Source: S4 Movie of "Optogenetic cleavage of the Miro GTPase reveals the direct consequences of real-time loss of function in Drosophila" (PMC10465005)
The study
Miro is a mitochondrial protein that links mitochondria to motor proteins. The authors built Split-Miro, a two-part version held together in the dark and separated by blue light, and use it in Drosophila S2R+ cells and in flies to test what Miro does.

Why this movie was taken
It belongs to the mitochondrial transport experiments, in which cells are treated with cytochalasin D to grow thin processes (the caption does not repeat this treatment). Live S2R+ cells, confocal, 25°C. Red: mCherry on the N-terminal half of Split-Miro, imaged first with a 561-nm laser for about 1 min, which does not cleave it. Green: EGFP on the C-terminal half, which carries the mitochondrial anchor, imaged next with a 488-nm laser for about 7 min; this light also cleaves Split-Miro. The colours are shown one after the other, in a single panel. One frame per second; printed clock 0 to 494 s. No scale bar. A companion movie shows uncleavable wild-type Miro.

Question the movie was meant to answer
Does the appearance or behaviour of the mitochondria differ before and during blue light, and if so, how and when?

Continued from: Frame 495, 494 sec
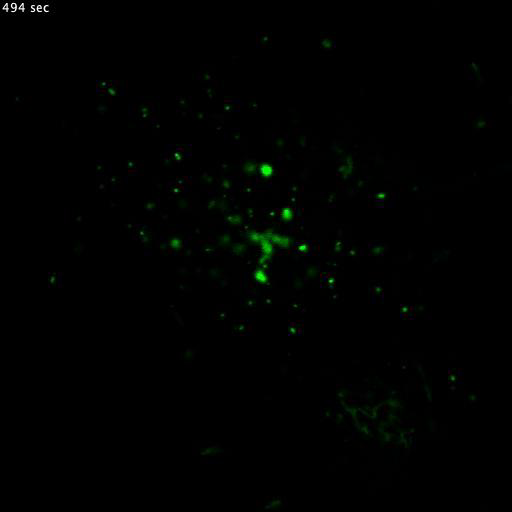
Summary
Miro links the outer mitochondrial membrane, through adaptors, to kinesin-1 and dynein, which pull mitochondria along microtubules. From 0 to 61 s, with Split-Miro joined, mCherry marked mitochondria in the cell body and along the processes. Motors carried some both ways, with pauses and reversals, while many stayed parked. Fainter mCherry also filled the processes, probably as unanchored N-terminal half.

From 62 s, 488-nm light excited EGFP on the membrane-anchored half and should have split the protein; in a companion movie of another cell, the N-terminal half leaves mitochondria within about 4 s of such light. Transport did not stop, but it thinned out over minutes. The share of five-second track segments outside the cell body with clear movement fell from about 18% (62–170 s) to 13%, 11% and 9% (386–494 s). Runs that did occur were about as fast as before and went both ways, so fewer were started or sustained.

Cell-body mitochondria became shorter and rounder, first visibly at about 71–75 s, when two turned into smooth spheres. Their midline length per area fell by about 40% by the end, with no rise in the number of separate bodies, so rounding explains more than fragmentation does. The change was uneven and partly reversible. One at upper right drew out a long tubule by 216 s, then was a sphere by 234 s and stayed mostly round. The central cluster extended a hook from about 230 s, lost it by about 312 s, and grew another tail that was longest near 436 s. The remaining transport probably uses other adaptors, residual joined Split-Miro or endogenous Miro; in mouse cells lacking both Miro proteins, TRAK adaptors still reach mitochondria and drive outward transport, and short, rounded mitochondria are commoner (PMC5793800).

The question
Yes. Both shape and motility change under blue light, on different time scales. Rounding begins within about 10–15 s and builds over minutes. Motility is at first similar to the mCherry minute (about 15% of segments moving in each), then falls to roughly half or less of its early blue-light level after 330 s, without full arrest. In the companion cell with uncleavable Miro, the same light leaves both measures nearly level: 26–30% of segments move in every period, and midline length per area stays within about 10% of its starting value. This argues against blue light alone as the cause. Dimming the early frames to the late brightness did not reproduce the shortening, and small organelles in the processes did not blur, so bleaching and general defocus are unlikely explanations, though large cell-body mitochondria may still shift in focus. The marker switches exactly when cleavage begins, so there is no EGFP baseline before blue light, and mCherry loss is never shown in this cell. Each condition is one cell here.

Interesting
1. Mitochondria respond unevenly. The faint neighbouring cell keeps thin branches at 494 s, yet a faint isolated rod beyond the upper processes at 101 s is a round spot by 271 s. Split-Miro level, microtubule attachment or light sensitivity could decide which ones round up. Confidence is moderate for the difference, low for the cause. Test: correlate rounding with EGFP level and light dose, alongside uncleavable Miro and a Miro-independent matrix marker.

2. Mitochondria still extend tubules minutes into blue light, and these later retract (230–312 s; 405–447 s; one lasting only seconds at 286–295 s). Motors may pull on a small patch of membrane, then let go; in other cells kinesin KIF5B draws out such tubules, with Miro1 as its receptor (PMC7478960). Confidence is fairly high for extension and retraction, low for mechanism. Test: image microtubules and kinesin-1 at tubule tips, and deplete kinesin-1 or endogenous Miro.

3. Shape responds within seconds but motility declines over minutes. Motors already engaged may outlast Miro, while starting a new run may need it; alternatively rounding itself may make later runs harder. Confidence is moderate for the order, low for the cause. Test: release Miro, then measure how often parked mitochondria start runs, separately for rounded and elongated ones.

4. Many tiny EGFP spots lie among the larger mitochondria. They may be small mitochondria or peroxisomes, which can carry Miro (PMC5870350); if so, some runs counted as mitochondrial belong to another organelle. Confidence is low. Test: label the mitochondrial matrix and peroxisomes together and compare their motion before and after cleavage.

